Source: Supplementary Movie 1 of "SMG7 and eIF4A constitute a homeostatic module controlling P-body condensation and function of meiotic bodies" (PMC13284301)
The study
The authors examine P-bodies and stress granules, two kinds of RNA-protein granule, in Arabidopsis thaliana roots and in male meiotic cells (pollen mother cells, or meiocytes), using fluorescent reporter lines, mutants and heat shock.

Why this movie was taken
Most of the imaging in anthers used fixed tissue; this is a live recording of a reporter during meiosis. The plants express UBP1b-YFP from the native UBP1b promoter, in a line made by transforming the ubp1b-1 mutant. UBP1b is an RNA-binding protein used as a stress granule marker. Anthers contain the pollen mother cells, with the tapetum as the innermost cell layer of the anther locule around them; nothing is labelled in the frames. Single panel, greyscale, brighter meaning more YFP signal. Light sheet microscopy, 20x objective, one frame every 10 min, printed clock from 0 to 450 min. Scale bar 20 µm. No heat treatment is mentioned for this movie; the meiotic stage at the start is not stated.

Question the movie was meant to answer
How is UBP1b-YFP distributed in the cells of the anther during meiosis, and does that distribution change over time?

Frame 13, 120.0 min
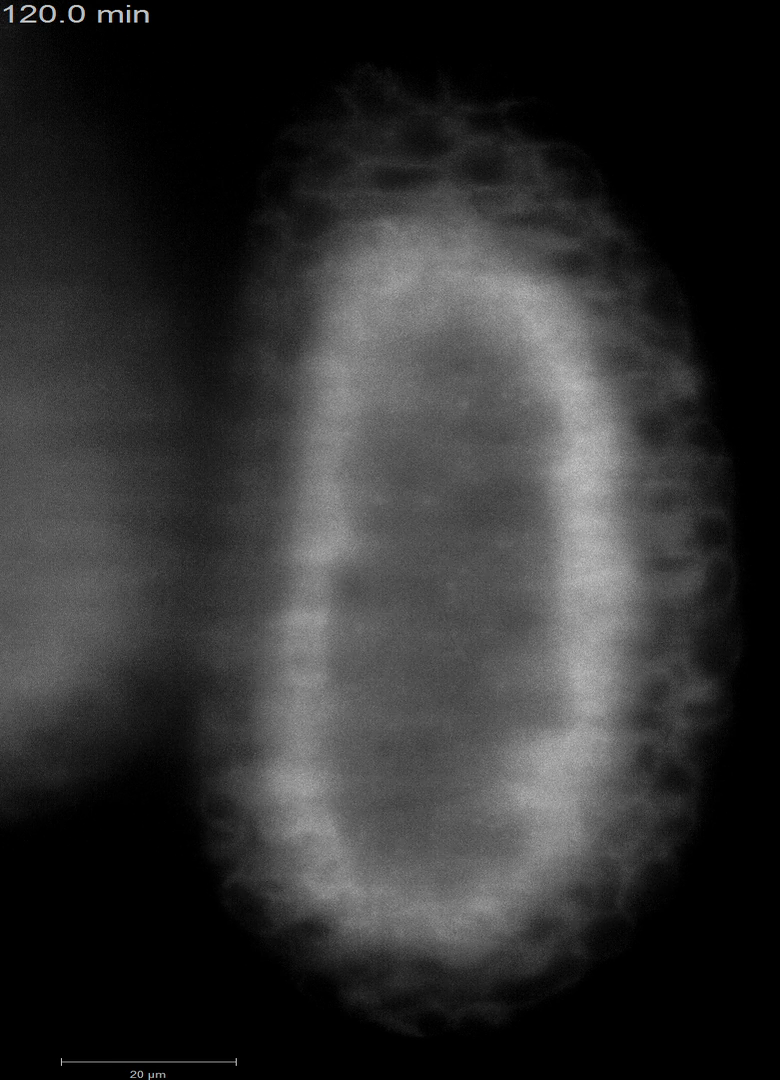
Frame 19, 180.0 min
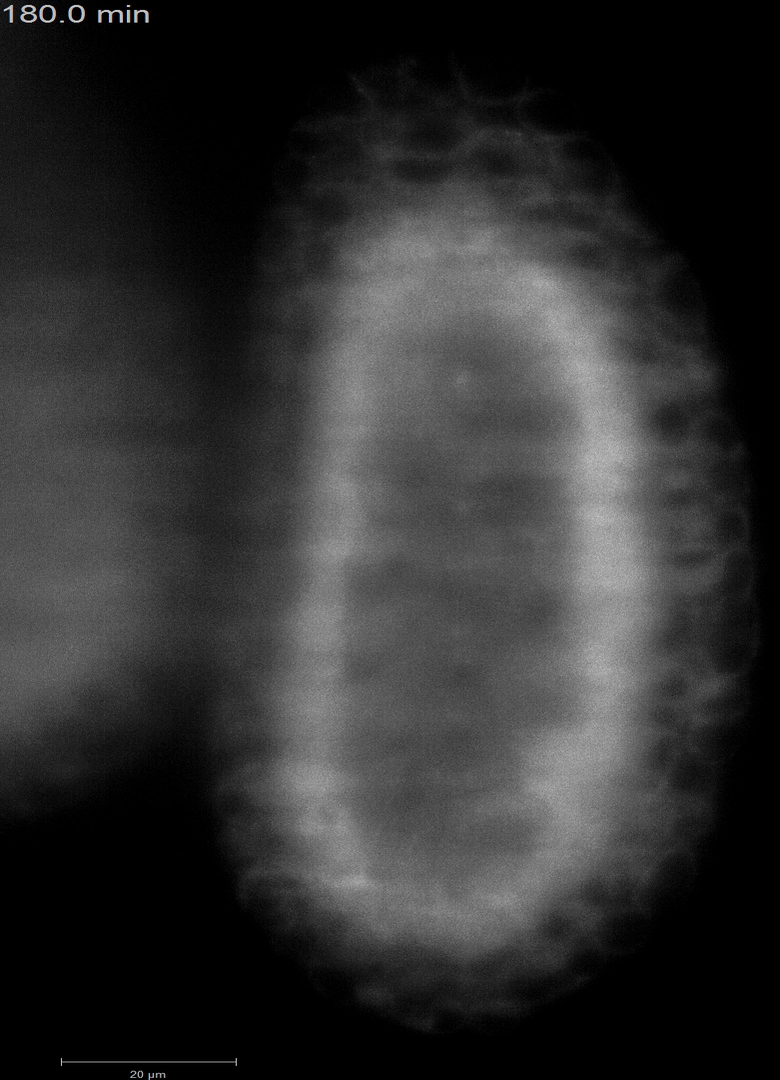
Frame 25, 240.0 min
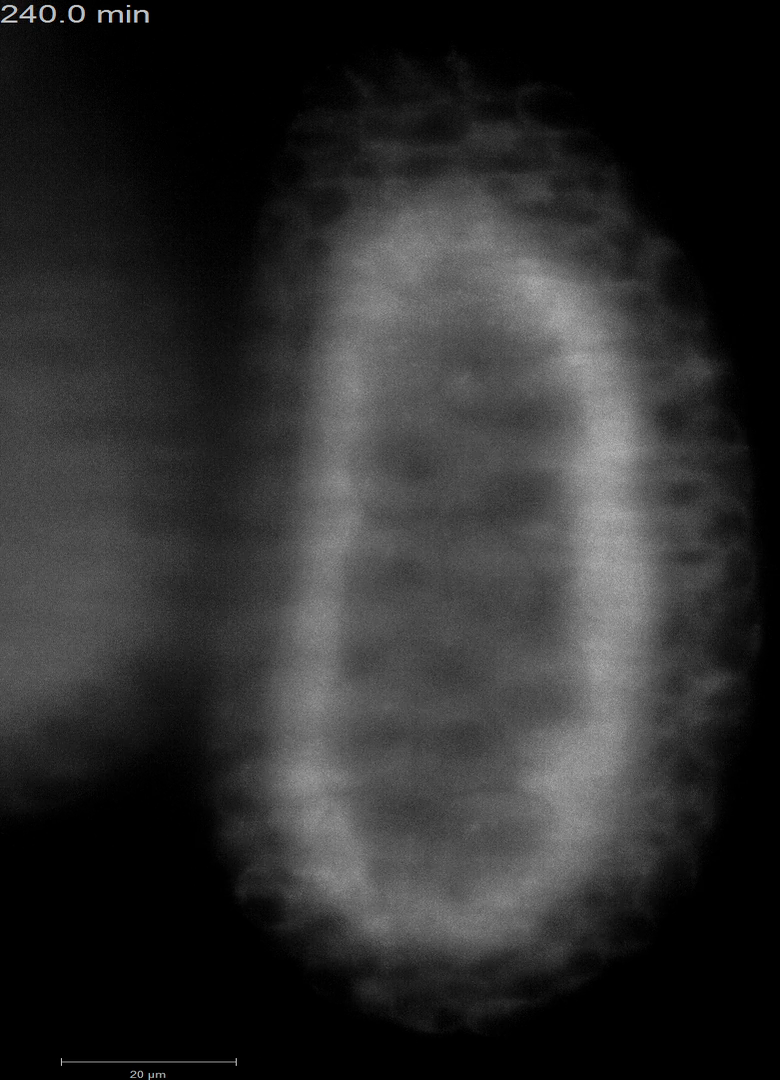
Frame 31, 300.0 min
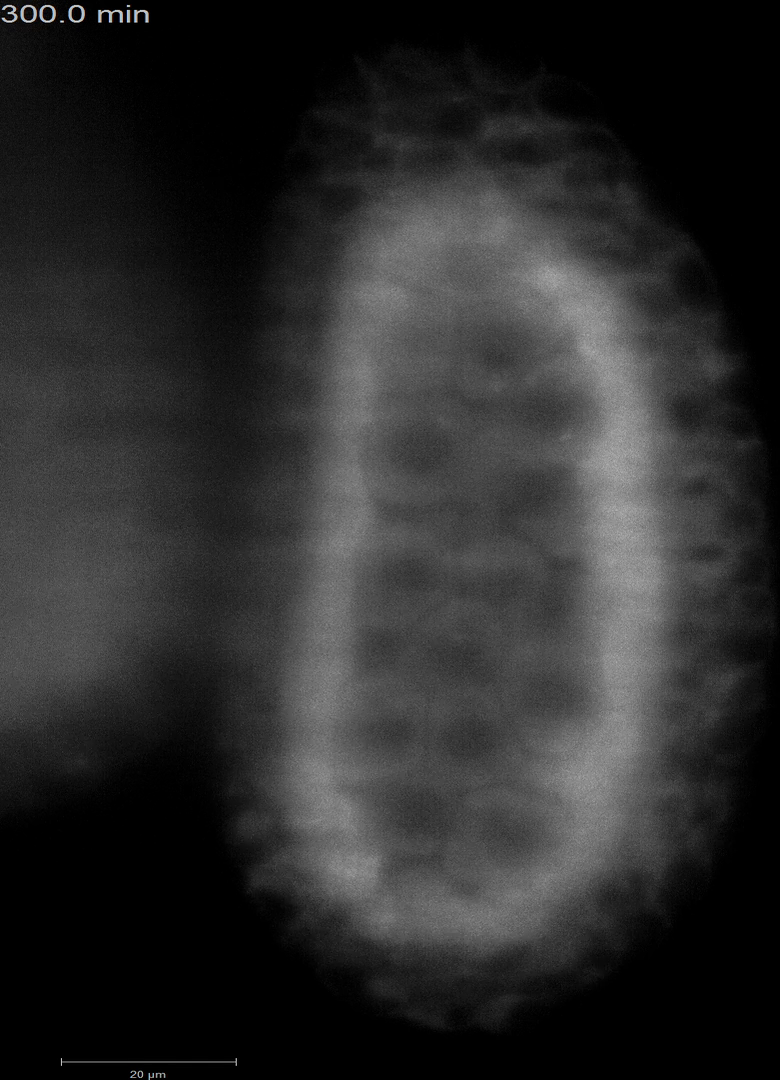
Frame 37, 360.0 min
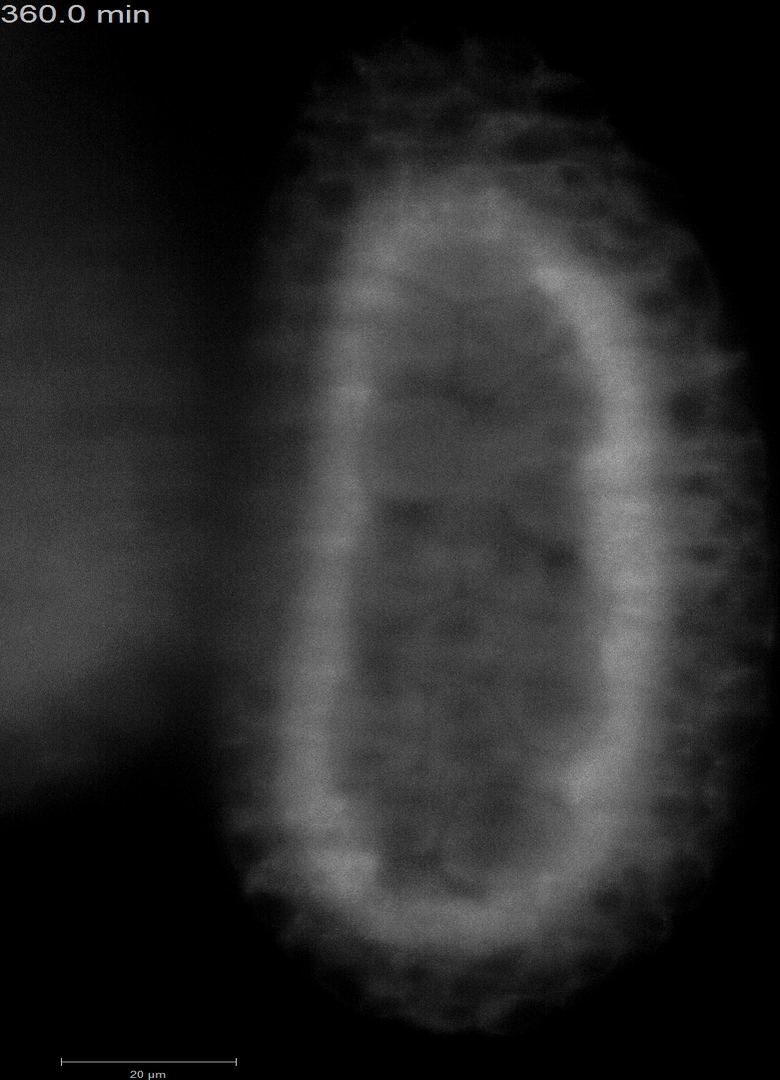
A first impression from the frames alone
Slow loss of UBP1b from probable nuclei over about 100 min before the envelope opens. Seen: meiocyte signal is nearly even early on. Centres then darken gradually from about 190 min until they are roughly 20% dimmer than their surroundings at 300 min, just before they fill. Uniform bleaching would not create this contrast. Inference: UBP1b, or its mRNA cargo, may be exported or excluded from the nucleus in late prophase, or new UBP1b may be retained in the cytoplasm. The gradual course is different from the abrupt filling, so it may be a separate regulated step. Cell rounding or improving focus are the main alternatives, because cell boundaries also sharpen.

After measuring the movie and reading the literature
Meiocyte nuclei slowly dim before their envelope opens
In one Arabidopsis anther locule, all 12 nuclei followed in cells undergoing meiosis slowly became darker than their cytoplasm for an RNA-binding protein and then refilled, most within 10-20 minutes, but better visibility as the tissue and optical section changed could explain much of the slow darkening.

The test that would decide this finding cannot be run here: there is no z-stack, nuclear marker or inert fluorescent protein, and two controls went against a clean reading.

What is seen is clear. In one locule, 12 of 12 tracked meiocyte nuclei become darker than their surroundings for UBP1b-YFP. The mean ratio is about 0.94 for the first 80 min and falls smoothly to 0.78 by 290-300 min. The decline begins at about 90-140 min, before the time given by the first reader. Refilling is steepest at 320-330 min in 11 of 12 nuclei. Selection-free counts of dark spots also rise, from 1-4 to 15.

The darkness at 300 min is genuine exclusion, because it vanishes in 10-20 min while the cytoplasm hardly changes. Whether the slow approach is movement of protein is unresolved. Bleaching cancels in a ratio. Added haze fails, because the difference grows about 2.6-fold relative to tapetum. Lateral defocus fails, because granules stay equally sharp from 100 to 300 min, and nuclear radius and edge width stay constant from 180 to 300 min.

Against this, gaps between cells gain contrast in parallel with nuclei. All 12 dark spots chosen early also darken, including two far from any tracked nucleus. The locule section widens, the interior darkens relative to tapetum, and the epidermal pattern drifts. Cell rounding and axial movement could therefore reveal an exclusion that was already there.

The fixed images do not settle it. At pachytene, UBP1b is nearly even in Supplementary Fig. 7b, only slightly lower in nuclei with a darker DAPI-poor centre in 8c, and clearly low in 9g and 9j. RBP47b, a relative, is even at pachytene and dim at the centre by diplotene in Fig. 5a. The text uses the movie only for foci.

UBP1b was already known to be nuclear in unstressed petiole cells and to move to granules on heat, so a nucleus-to-cytoplasm shift is a known kind of behaviour. Published timing gives about 3 h for diplotene plus diakinesis, similar to this decline; staging here is inferred. Slow release of nuclear RNA in larch prophase is only an analogy. The new part is this time course, which I did not find in print.

I give real progressive depletion about 45%, better visibility about 45%, and nuclear or nucleolar rearrangement about 10%. Regulated export, import block and cytoplasmic retention are untested.

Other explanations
E2 (about 45% as the main cause): exclusion was already present and became easier to see through axial drift, rotation or growth, less tapetal haze, and rounding of cells.
For: tapetum peak-to-peak width 246 to 280 px, interior/tapetum ratio 0.48 to 0.415; epidermal pattern similarity to the 290-min frame only 0.36-0.60 at 0 min; gaps and non-nuclear dark spots also darken; dark pachytene nuclei in Supp. Figs 9g and 9j.
Against: constant granule sharpness, nuclear radius and edge width; 12 of 12 nuclei change in the same direction, though a plane shift should make some worse; gap contrast separates from its control only after about 200 min, later than the nuclear change; falling somatic contrast.

E3 (about 10%): nuclear compaction, organelle clearing, or a nucleolus moving or enlarging in the section makes any cytoplasmic protein look more excluded. For: no inert protein; eIF4A1 nuclei are dark in prophase too; in Supp. Fig. 8c the darkest part of pachytene nuclei is a DAPI-poor centre, probably the nucleolus. Against: apparent radius constant from 180 to 300 min.

Uniform bleaching or lateral defocus alone: below 2%.

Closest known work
PMC13284301 (opened; source): fixed-stage UBP1b and RBP47b images, even or dark nuclei, no kinetics.
PMC4911357 (opened; nearest): UBP1b-Venus is nuclear in unstressed petiole cells and moves to cytoplasmic granules on heat. Same protein and direction; different tissue and trigger, no meiosis.
PMC6559805 (opened): live Arabidopsis male meiosis, rapid envelope breakdown, diplotene plus diakinesis about 3 h; tubulin and REC8 only.
PMC7012603 (opened): same light sheet method; ASY1 and histone reporters; no nuclear exclusion of a cytoplasmic RNA-binding protein in the passages read.
PMC8395157 (opened): larch microsporocytes slowly release nuclear poly(A) RNA in prophase; RNA in fixed cells of another species.
Left as new: only the time course of UBP1b nuclear contrast before envelope opening, in one locule, cause unknown.

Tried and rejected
Rejected as sole cause: uniform bleaching (cancels in a ratio), additive haze alone, lateral defocus, tracking error (fixed and tracked positions agree), selection of late-dark spots (selection-free counts also rise).
Not rejected: axial change of section, cell rounding, nucleolus position.
Measurements that did not help or went against the reading: gap contrast rises with nuclear contrast (a check used wide minima biased by noise); early-chosen dark spots darken in 12 of 12 cases, including non-nuclear ones; tapetum edge slope roughly flat and too coarse to exclude axial drift; late puncta counts dominated by noise; smoothed frame-to-frame changes of nuclear and gap contrast correlate at 0.39, so they share some short-term variation.

